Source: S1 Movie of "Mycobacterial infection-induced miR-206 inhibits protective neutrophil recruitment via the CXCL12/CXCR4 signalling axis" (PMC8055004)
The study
The authors use zebrafish embryos infected with Mycobacterium marinum to test what the host microRNA miR-206 does during infection, by knocking it down with an antagomiR and examining bacteria and immune cells.

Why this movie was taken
It is the control for the knockdown movie. The embryo is labelled 'Scramble control', i.e. given a scramble control instead of the miR-206 antagomiR (injected at the single-cell stage). At about 1.5 days post fertilisation, roughly 200 CFU of M. marinum were injected into the trunk, away from the caudal haematopoietic tissue. Neutrophils are red (lyzC:DsRed); M. marinum is green (Wasabi); yellow marks overlap of the two colours. Single panel, live time-lapse on a Deltavision Elite at 28°C, embryo mounted in agarose. The printed clock (hours:minutes post infection) runs from 01:00 to 22:16. The methods give 60–180 s between images for such time-lapses; the exact interval here is not stated. Scale bar 100 µm.

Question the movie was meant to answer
How do neutrophils behave around the site of infection over the first day in a control embryo, and does their number there change with time?

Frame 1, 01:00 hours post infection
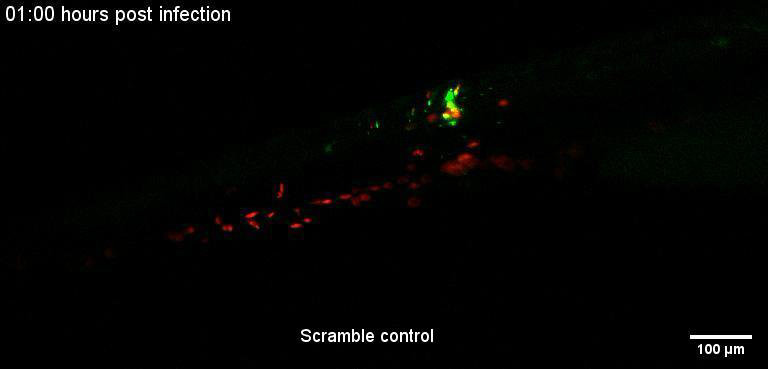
A zebrafish embryo at this age fights infection with innate cells alone, because it has no mature lymphocytes. Neutrophils, reported here by lyzC:DsRed, are held largely in the caudal haematopoietic tissue, a vascular niche along the ventral tail. In other zebrafish work, Cxcl12–Cxcr4 signalling retains them there, while Cxcl8 family chemokines acting through Cxcr2 draw them to wounds and microbes. Macrophages, the main hosts of M. marinum, are unlabelled and may be present unseen. This scramble-treated embryo keeps its normal miR-206, so it sets the baseline for how many neutrophils come, how long they stay, and whether they leave.

At one hour, recruitment has begun but is small. Wasabi-labelled bacteria form a compact deposit in the dorsal trunk, with smaller clusters scattered tailward, and only a handful of neutrophils lie on or beside it. Most remain in a ventral band that probably marks the haematopoietic tissue, including a dense group just below the infection. Some there are elongated, which fits crawling or confinement in vessels, though one frame cannot show movement. Overlap of the two signals at the deposit suggests contact or phagocytosis, but cells lying above or below bacteria would look the same. The needle wound itself probably contributes to this early attraction.

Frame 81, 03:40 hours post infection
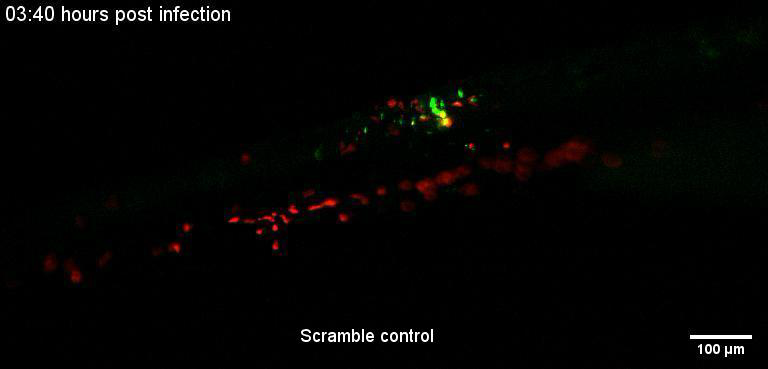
The control embryo has moved from first contact to active recruitment. Separable neutrophils within about 100 µm of the deposit rise from roughly five to eight by about 02:20, then fluctuate around a modest plateau. Some now sit among the scattered bacterial clusters tailward of the main deposit, and their changing positions and shapes fit crawling and searching rather than a fixed ring. Local chemokines, bacterial products and needle damage probably all contribute.

The ventral population fills rather than empties, with more cells, many dim and deep, along its headward part. Newly made or incoming cells, or rising DsRed, could offset the few called out. The movie does not establish where each arrival came from.

Some neutrophils probably carry bacteria. A small body bright in both signals crawls about 110 µm headward, away from the deposit, between 01:12 and 01:28 (about 7 µm/min), and another holds Wasabi tailward and ventral of the deposit from about 02:04 to 02:32. At 03:40 a neutrophil meets a Wasabi speck ventral to the deposit, but that speck was already drifting there without DsRed from about 03:28, so a passing contact is likelier than uptake, and an unlabelled macrophage may be its carrier. The main deposit persists, its lower part still overlapping with lyzC:DsRed. Neutrophil arrival has therefore not cleared the infection, although persisting Wasabi does not prove that every bacterium is alive.

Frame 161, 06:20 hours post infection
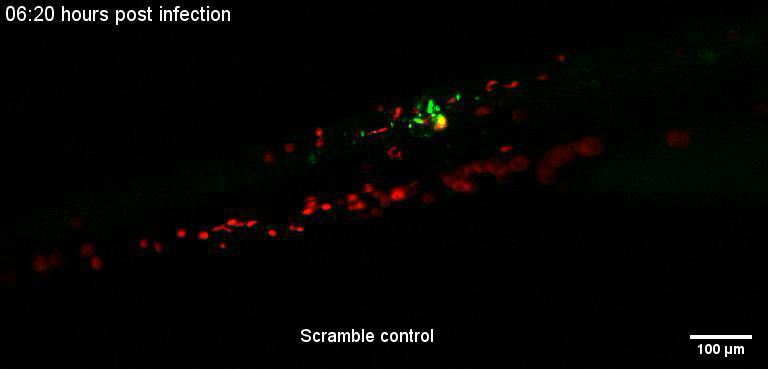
Neutrophils keep patrolling the infection rather than settling on it. They crowd closely around the bacteria at about 05:00 to 05:24, then by 06:20 lie more spread out along the dorsal trunk, both headward and tailward of the deposit. This looks more like redistribution than a fall in number, because fewer lie close while more lie along the trunk. Stretched, curved and branched shapes fit crawling through tight tissue, probably under changing local chemokine cues. One irregular cell rises from the dorsal edge of the ventral band by about 05:40, then hovers in the gap without reaching the bacteria by 06:20.

A neutrophil near the dorsal margin, about 150 to 200 µm headward of the deposit, overlaps Wasabi at 04:08 to 04:16 and again at 04:40 to 05:04. This favours bacteria carried away inside a neutrophil, although it may not be one cell throughout.

In contrast, the rounded body where lyzC:DsRed and Wasabi overlap at the deposit stays put. It may be a neutrophil loaded with bacteria and immobilised, a dying one, or an unlabelled macrophage holding neutrophil remains. The bacteria beside it shift from a compact column into smaller clusters, perhaps through handling by phagocytes, yet are not cleared. The ventral population stays well stocked.

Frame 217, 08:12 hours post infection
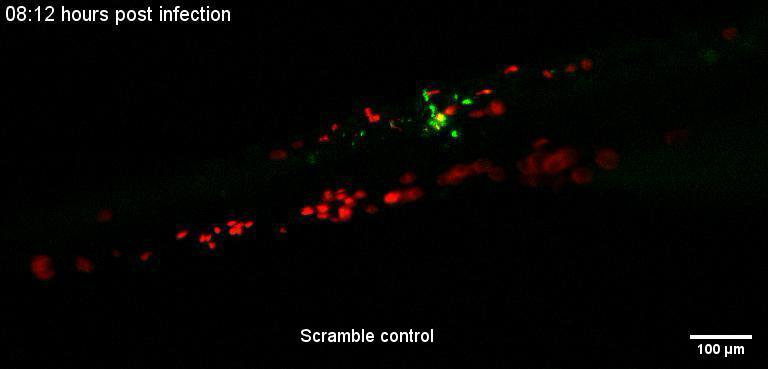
Neutrophil attendance holds roughly steady while the infected focus itself is remodelled. Neutrophils remain strung along the dorsal trunk on both sides of the bacteria, and their changing positions and shapes fit continued patrol. Several stretch among the tailward bacterial clusters between 07:00 and 07:56, but fewer lie there by 08:12, while others sit against the headward edge of the deposit. The gap to the ventral band is largely clear from about 07:16, apart from an occasional cell at its headward end, so no steady stream from the haematopoietic tissue is visible. That population remains well stocked.

The stationary double-labelled body shrinks to a small overlapping core after 07:00, with Wasabi now dominating around it. A neutrophil may have died and lost its DsRed, been digested by an unlabelled macrophage, or simply crawled away from the bacteria. By 08:12 the bacteria are more dispersed, with separate clusters headward and ventral of the core. Transport by phagocytes, perhaps macrophages, is plausible; clearance is not evident.

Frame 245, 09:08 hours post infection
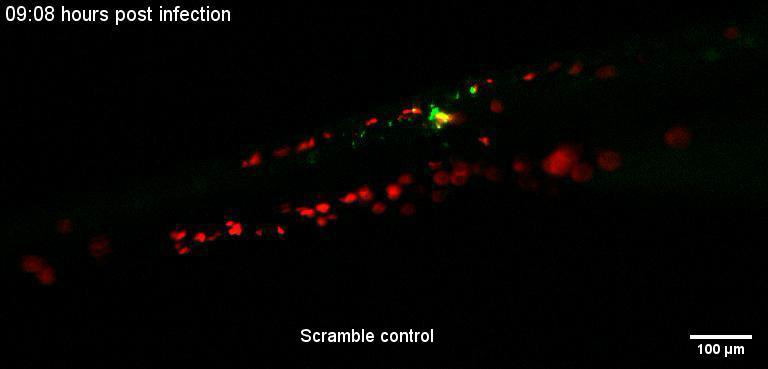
Neutrophils continue to turn over around the infection without massing on it, while the bacteria draw together again. The fragments that had spread at 08:12 gather into a compact focus by 08:52, so that dispersal was not the start of lasting spread. Bacteria-laden phagocytes moving closer together is a plausible cause. One bright Wasabi cluster takes a continuous path from ventral of the focus, around its headward side, to the dorsal margin, travelling roughly 80 µm between 08:12 and 09:00 at under 2 µm/min. A blurred neutrophil lies against it from about 08:24 to 08:40 but stays beside the core as the Wasabi moves on. With little DsRed of its own, the cluster is most likely carried by an unlabelled macrophage.

The double-labelled core gains overlap by 09:08, when a neutrophil beside it extends over its headward edge. This favours renewed contact over simple loss of a dying cell, without proving uptake.

Other neutrophils stretch along the dorsal trunk. A slender one appears between the infection and ventral band from 09:00, its origin unclear. The ventral population loosens into a more evenly spaced line but stays well stocked.

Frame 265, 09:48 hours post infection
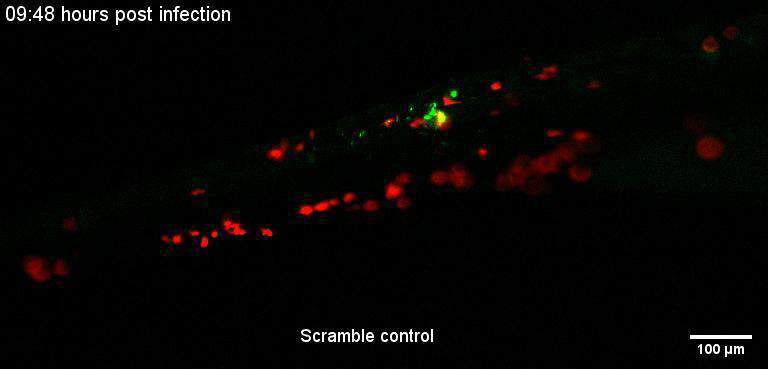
Neutrophils now work the edge of the infected focus at close quarters, in shifting contacts rather than stable attachments. One curls against its dorsal margin at 09:16. Neutrophils there then appear rounded, stretched and, by 09:48, wedge-shaped beside a separate Wasabi cluster, while another lies on the tailward flank. Such reshaping fits probing or attempted phagocytosis. Overlap in the core rounds up and holds until about 09:40, then lies mainly along its headward side, consistent with continuing neutrophil–bacteria association but not proof of uptake. The dorsal Wasabi cluster draws back toward the focus by 09:24, dims, and is bright again by 09:48, possibly in a moving phagocyte that changed depth. Bacterial load shows no obvious drop.

Traffic along the trunk runs both ways. A slender neutrophil leaves a tailward group and crawls toward the infection at roughly 12 µm/min from 09:40, overlapping tailward Wasabi by 09:48. Far tailward, another seems to leave the tail end of the band near 09:20, travels about 140 µm farther tailward by 09:36, then turns and is coming back by 09:48, as expected of searching. Several neutrophils enter the space between infection and band, especially headward, without forming a directed stream. The ventral population regroups but remains well stocked.

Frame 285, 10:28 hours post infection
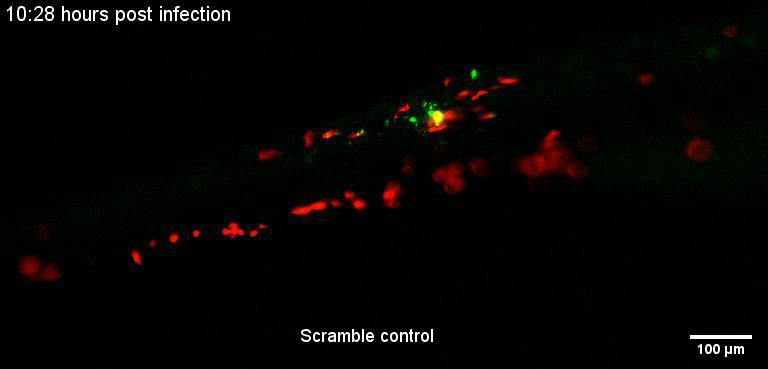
Neutrophils crowd back around the infection, mainly by shifting toward its headward side, where elongated cells now lie dorsal to and beside the deposit. One appears to crawl from the gap above the ventral band to the deposit's ventral edge between 09:48 and 10:20, covering about 65 µm at roughly 2 µm/min. This is much slower than the cell that approached along the trunk by 09:48, and its earlier origin is unknown. Because the crowding at 05:00 dispersed, this may be another transient wave, perhaps from renewed local chemokine release.

The dorsal Wasabi cluster leaves the focus, moving nearly 30 µm by 09:56 and then only creeping dorsally. Its movement without obvious DsRed again suggests an unlabelled macrophage; a neutrophil touches it near 10:20. The main overlapping core persists, and neutrophils also overlap the tailward bacteria, so contact continues without evident clearance.

The ventral population stays well stocked, while one neutrophil at its far end crawls tailward after 10:12, away from the infection.

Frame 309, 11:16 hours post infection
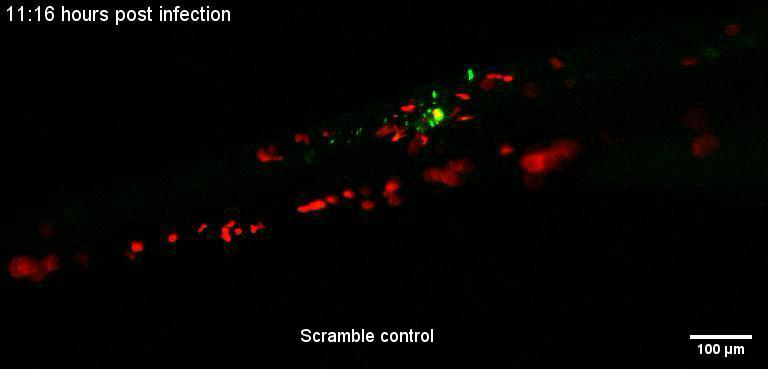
Neutrophils around the infection are redistributing again: the headward gathering loosens by about 10:52, and by 11:16 several crowd the deposit's tailward and ventral flanks. Much of this comes from along the trunk. Between 10:44 and 11:00 neutrophils work among the tailward bacterial clusters, one curling around a cluster and then overlapping its Wasabi. By 11:08 elongated cells reach from there toward the deposit. Shifting local attractants, perhaps released by phagocytes handling bacteria, could reorient cells already nearby without raising the total much.

Individual cells also pause and restart. A slender neutrophil lies along the core's ventral edge for about 40 minutes, then is gone by 11:16. Another, deeper and blurred, rests in the gap above the ventral band through 11:12, then has moved only about 20 µm toward the deposit by 11:16, where a sharper neutrophil at the deposit's ventral edge meets it.

DsRed overlap in the core shrinks while Wasabi persists, so these contacts bring no evident clearance. The dorsal bacterial cluster, possibly inside a macrophage, has nearly stopped moving. The ventral population remains well stocked.

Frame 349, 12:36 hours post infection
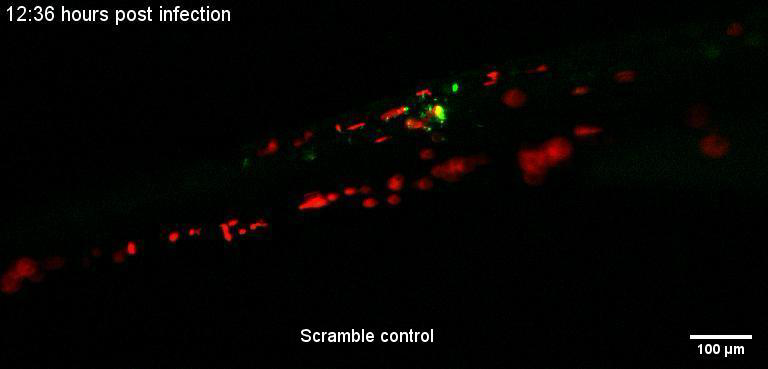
Neutrophils make another brief, close assault on the bacteria and then loosen, so attendance still comes in waves. From 11:56 they line the tailward and dorsal sides of the core, and by 12:20 DsRed presses over its tailward half. By 12:36 much of that contact has gone, leaving one cell on the flank and others stretched tailward. Just tailward of the core, a rounded neutrophil-sized body keeps its Wasabi overlap from about 11:56 to 12:32, consistent with uptake, although depth overlap remains possible.

One neutrophil also goes back. A sharp, compact cell at the deposit's ventral edge at 11:16 crosses the gap and reaches the ventral band by 11:28, about 75 µm at roughly 6 µm/min, so a neutrophil can probably leave the infection alive. The blurred cell it met stays behind and lingers above the band from 11:32.

The dorsal Wasabi cluster had not settled: it returns steadily, closing roughly 35 µm on the core at under 0.5 µm/min. Slow movement without clear DsRed still favours an unlabelled macrophage.

Headward, one neutrophil appears to move away at about 7 µm/min between 12:12 and 12:20. Neither lasting clearance nor depletion of the ventral population is evident.

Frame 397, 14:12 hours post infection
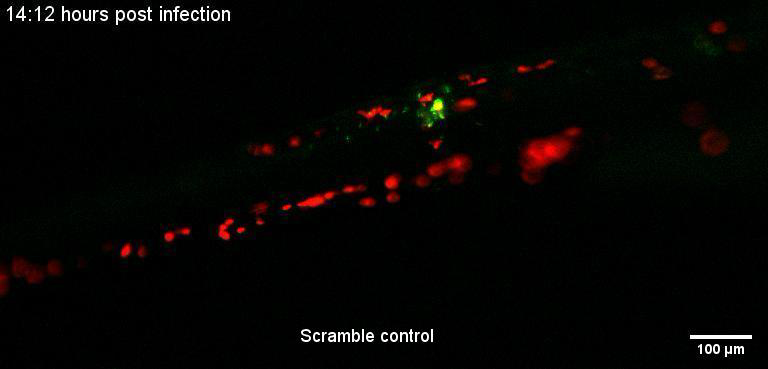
The neutrophils keep exchanging contacts with the bacteria, while trunk attendance stays near its plateau. They work the tailward and dorsal flanks until about 13:24. By 14:12 only one or two touch the focus, with others strung headward or gathered tailward. One, deeper in the tissue and so blurred, seems to reach the headward edge by 13:08 and draw back by 13:40, although it could be two cells. The overlap within the core becomes a compact, rounded body by 13:40 and persists, so neutrophil material probably remains with the bacteria as visitors change.

The dorsal Wasabi cluster halts beside the focus, then dims abruptly between 13:24 and 13:40 as neutrophils appear next to it, leaving weak, diffuse signal. Killing or dispersal is possible, but its earlier dimming was reversible, so a depth change is as likely.

The neutrophil lingering above the ventral band leaves after 13:08. Another, overlapping the ventral bacteria at 13:56, probably backs off some 30 µm toward the band by 14:12. The band closes a gap in its line and stays well stocked.

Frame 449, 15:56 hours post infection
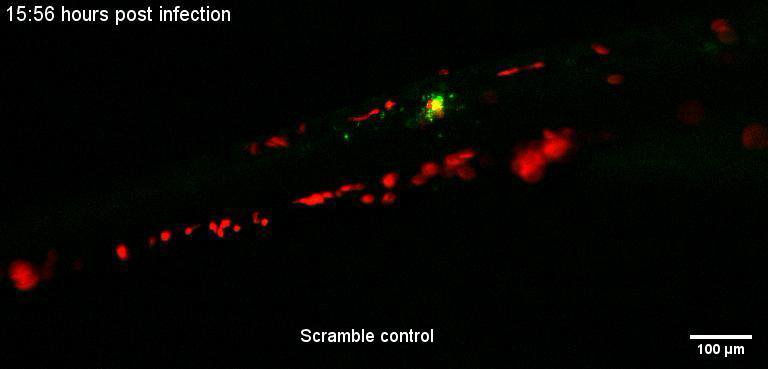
Neutrophils ease off the bacteria and spread along the dorsal trunk before touching the core again. The cell that had backed off ventrally at 14:12 turns round rather than leaving: it passes the ventral-headward side by 14:20 and lies stretched along the core's headward edge by 14:28, having moved about 55 µm at roughly 5 µm/min. Withdrawal can thus be brief, as expected if such cells still sense local attractants. Branched cells flank the core tailward at 14:28.

By 15:04 to 15:24 most neutrophils have let go and lie strung out on both sides. One arches over the dorsal margin at 15:40, and by 15:56 DsRed overlaps the tailward and ventral sides. Separable neutrophils within about 100 µm fall from about six to three or four, as few as at any time so far, while more remain farther along the trunk, so dispersal explains at least part of the thinning.

The dimmed dorsal Wasabi cluster, blurred at first, sharpens and regains about two-thirds of its former brightness by 15:00 to 15:24, favouring a depth change or regrouping over killing. The double-labelled core persists among scattered Wasabi specks, so clearance is still not evident. The ventral band rearranges, with a gap opening partway along, but stays well stocked.

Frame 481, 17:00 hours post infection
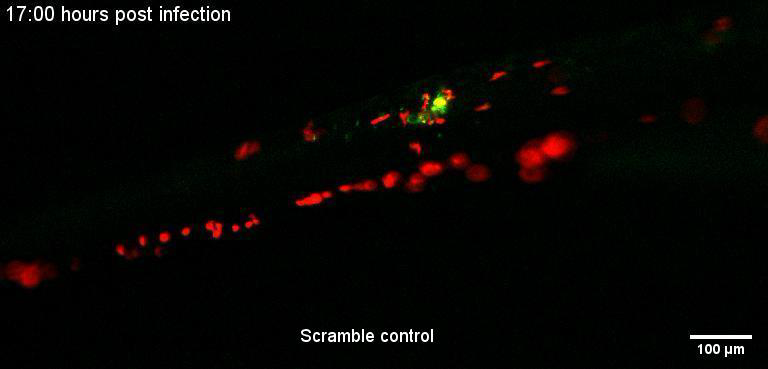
The neutrophils mount another close wave, so the slight thinning at 15:56 was temporary. By 16:20 they press on the tailward and ventral sides of the core, and by 16:36 several surround it. At 17:00 separate cells still line its dorsal, tailward and ventral edges, with others nearby.

Cells converge from more than one side. One headward probably closes about 70 µm between 16:20 and 16:28, then lingers short of the core, stretching and curving. A branched neutrophil sits just above the ventral band at 16:36. By 16:52 one cell is partway to the deposit while another is at the band's edge, and at 17:00 one stands clear in the gap. This is suggestive evidence that the band supplies neutrophils a few at a time, perhaps in response to renewed chemokine release, although identities are uncertain. The band remains well stocked.

A patch tailward and ventral of the core, speckled with both signals from 16:20, loses much of its DsRed by 17:00 while Wasabi remains. This fits neutrophils handling bacteria and moving on. The rounded core persists, without evident clearance.

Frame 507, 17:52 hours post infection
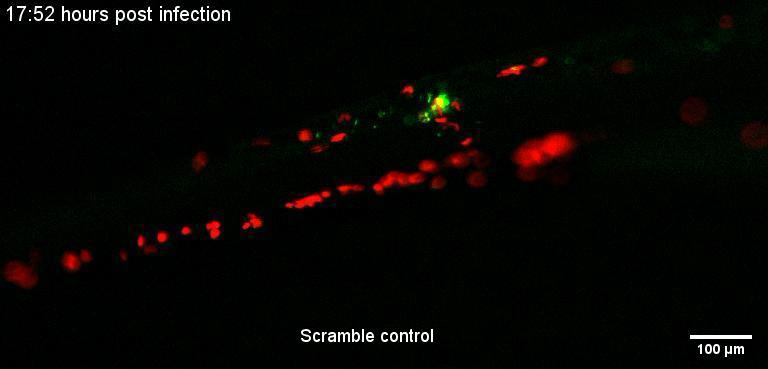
The neutrophil wave at 17:00 renews itself and then breaks up. Contact briefly slackens at 17:16. DsRed then spreads over the tailward and ventral parts of the core from 17:24 to 17:44, and by 17:52 most of it has withdrawn, leaving a small overlap and a few cells at the margins.

Departures are clearer than usual. A blurred, deeper neutrophil moves steadily headward from 17:32 to 17:52 at about 9 µm/min, and another crawls roughly 85 µm tailward by 17:32, then stops. The headward one has a faint Wasabi-like overlap, so carriage of bacteria is possible but unproven.

Ventrally, a slender neutrophil hangs from the underside of the focus at 17:12, stands in the gap at 17:16, then arcs tailward to reach the tailward bacterial clusters by 17:44. It more probably came off the focus than out of the band, although a small cell at the band's edge at 17:24 leaves some doubt. Slender cells later extend from the core toward the band, probably leaving. A persistent, cell-sized ring of Wasabi tailward of the core could outline an infected macrophage. Bacteria persist, and the band stays well stocked.

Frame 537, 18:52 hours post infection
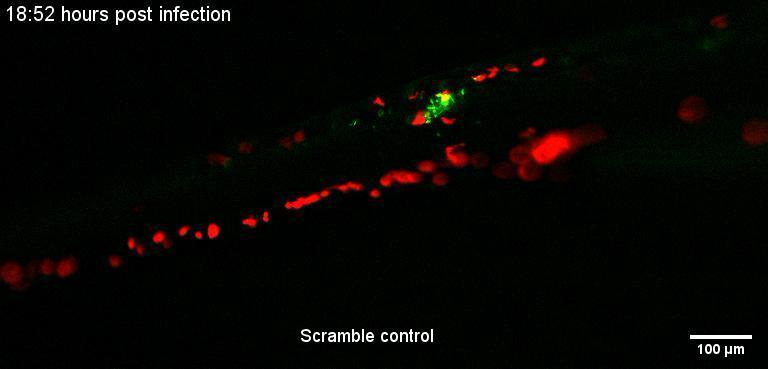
Neutrophils regroup around the infection after the 17:52 break-up, largely from cells already along the trunk, while one probably heads back to the band. Two just headward close about 60 µm by 18:04, then shuttle near the focus, and by 18:52 four lie in a dorsal row headward of it. One or more there repeatedly carry a small Wasabi overlap, at 17:52, 18:12 and from 18:32 on, which favours mobile neutrophils having taken up bacteria, although it may not be one cell.

The departing cell pulls away from the focus's headward edge near 18:24, where two neutrophils had been pressed together, and lies just above the band by 18:32 to 18:36, moving at about 9 µm/min. It stays there at 18:52. The opposite journey is made by a neutrophil that crawls inward from the tailward clusters after 18:20, slowly and then at about 8 µm/min, to press against the focus's tailward-ventral edge by 18:52.

The slender cell above the ventral band lingers, changing shape, and only appears to join the well-stocked band by 18:52.

Wasabi loosens into an elongated, speckled focus from about 18:20, and the double-labelled core shrinks to a small dorsal spot at 18:52. Handling by phagocytes may explain this; earlier dispersals reversed, and clearance is not evident.

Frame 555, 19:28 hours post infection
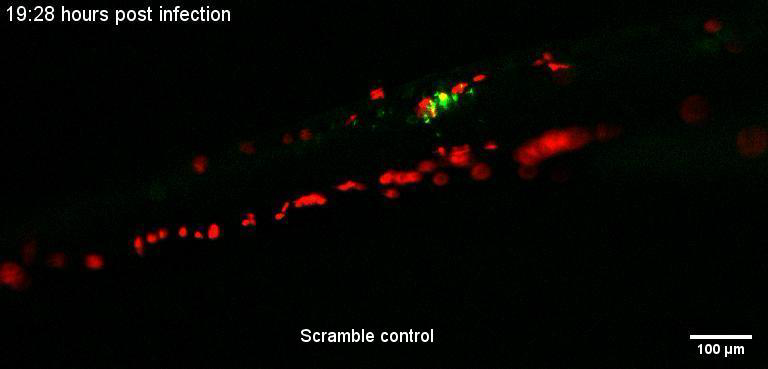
The neutrophils split up along the trunk while contact with the bacteria is renewed. The dorsal row seen at 18:52 mostly drifts headward until 19:08, at roughly 3 µm/min for the cell nearest the infection. By 19:16 two neutrophils lie at the focus's headward edge, and by 19:28 one touches it. Others gather well over 100 µm headward, changing from stretched to branched. Some probably turned back, although cells met and identities are uncertain. Different responses in neighbouring cells suggest weak or patchy attraction.

The cell pressing tailward appears to spread onto the bacteria by 19:00, and DsRed overlap expands, so the core's shrinkage at 18:52 was temporary. A flattened neutrophil stays along the ventral edge until about 19:20, then leaves or merges with the core. Wasabi persists in compact clusters, without evident clearance.

The neutrophil that had probably left the focus near 18:24 creeps tailward along the top of the ventral band, rests on it by 19:12 to 19:16 and merges with it by 19:24. If it is one cell throughout, a neutrophil has gone from bacteria back to the band alive, which fits reverse migration as described at zebrafish wounds (PMC6684839). The band remains well stocked.

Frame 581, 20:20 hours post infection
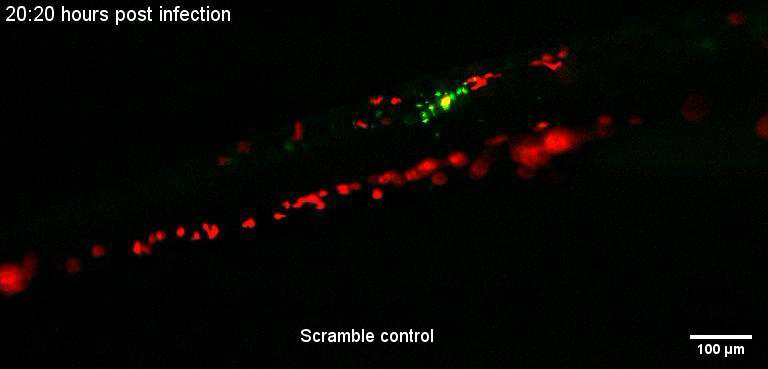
The neutrophils complete another short round of contact and release, and they let go from both ends of the infection. Until 20:04 they change position over the bacteria: the tailward cell's DsRed splits into dorsal and ventral-edge patches by 19:48, and at 20:04 a hooked cell wraps the dorsal-tailward margin. By 20:12 a cell, probably that one, lies about 35 µm tailward, having moved at roughly 4 µm/min. DsRed on the headward side then gives way to a branched neutrophil some 25–30 µm farther headward by 20:20. A small Wasabi overlap at its trailing end fits carried bacteria or a last contact.

The compact double-labelled core stays bright after these visitors leave, so its overlap does not depend on them; ingested neutrophil remains or a resident neutrophil remain possible. Wasabi specks now string out toward the departing cell, without evident clearance.

Headward cells reshape and regroup nearby, so attendance redistributes rather than falls. The ventral band remains well stocked.

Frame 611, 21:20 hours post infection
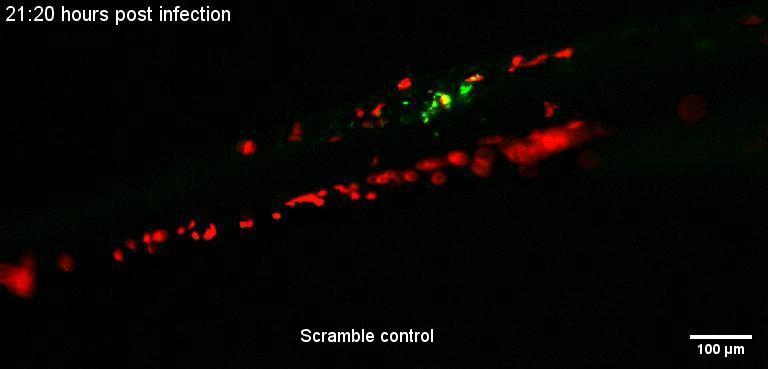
Neutrophils keep light contact with the bacteria, and the release seen at 20:20 is only partial. The headward cell that seemed to be leaving stays beside the infection for the whole hour, repeatedly reshaping, with a small Wasabi overlap that persists. This favours sustained contact or uptake over a last touch. Next to it, strung-out Wasabi specks gather into a compact patch by 20:40, perhaps inside an unlabelled macrophage. The double-labelled core persists, and clearance is not evident.

Farther headward, neutrophils extend toward the focus in a loose line by 21:08, then draw back. On the other side, one or two close to about 50 µm tailward-dorsal of the core by 21:00 without joining it, so attraction is probably weak.

The ventral band loses and refills a gap as cells shift along it. A bump on its dorsal edge at 21:08 is followed at 21:20 by a branched neutrophil about 35 µm farther dorsal, suggesting exit toward the trunk, although its origin and destination are unproven. The band stays well stocked.

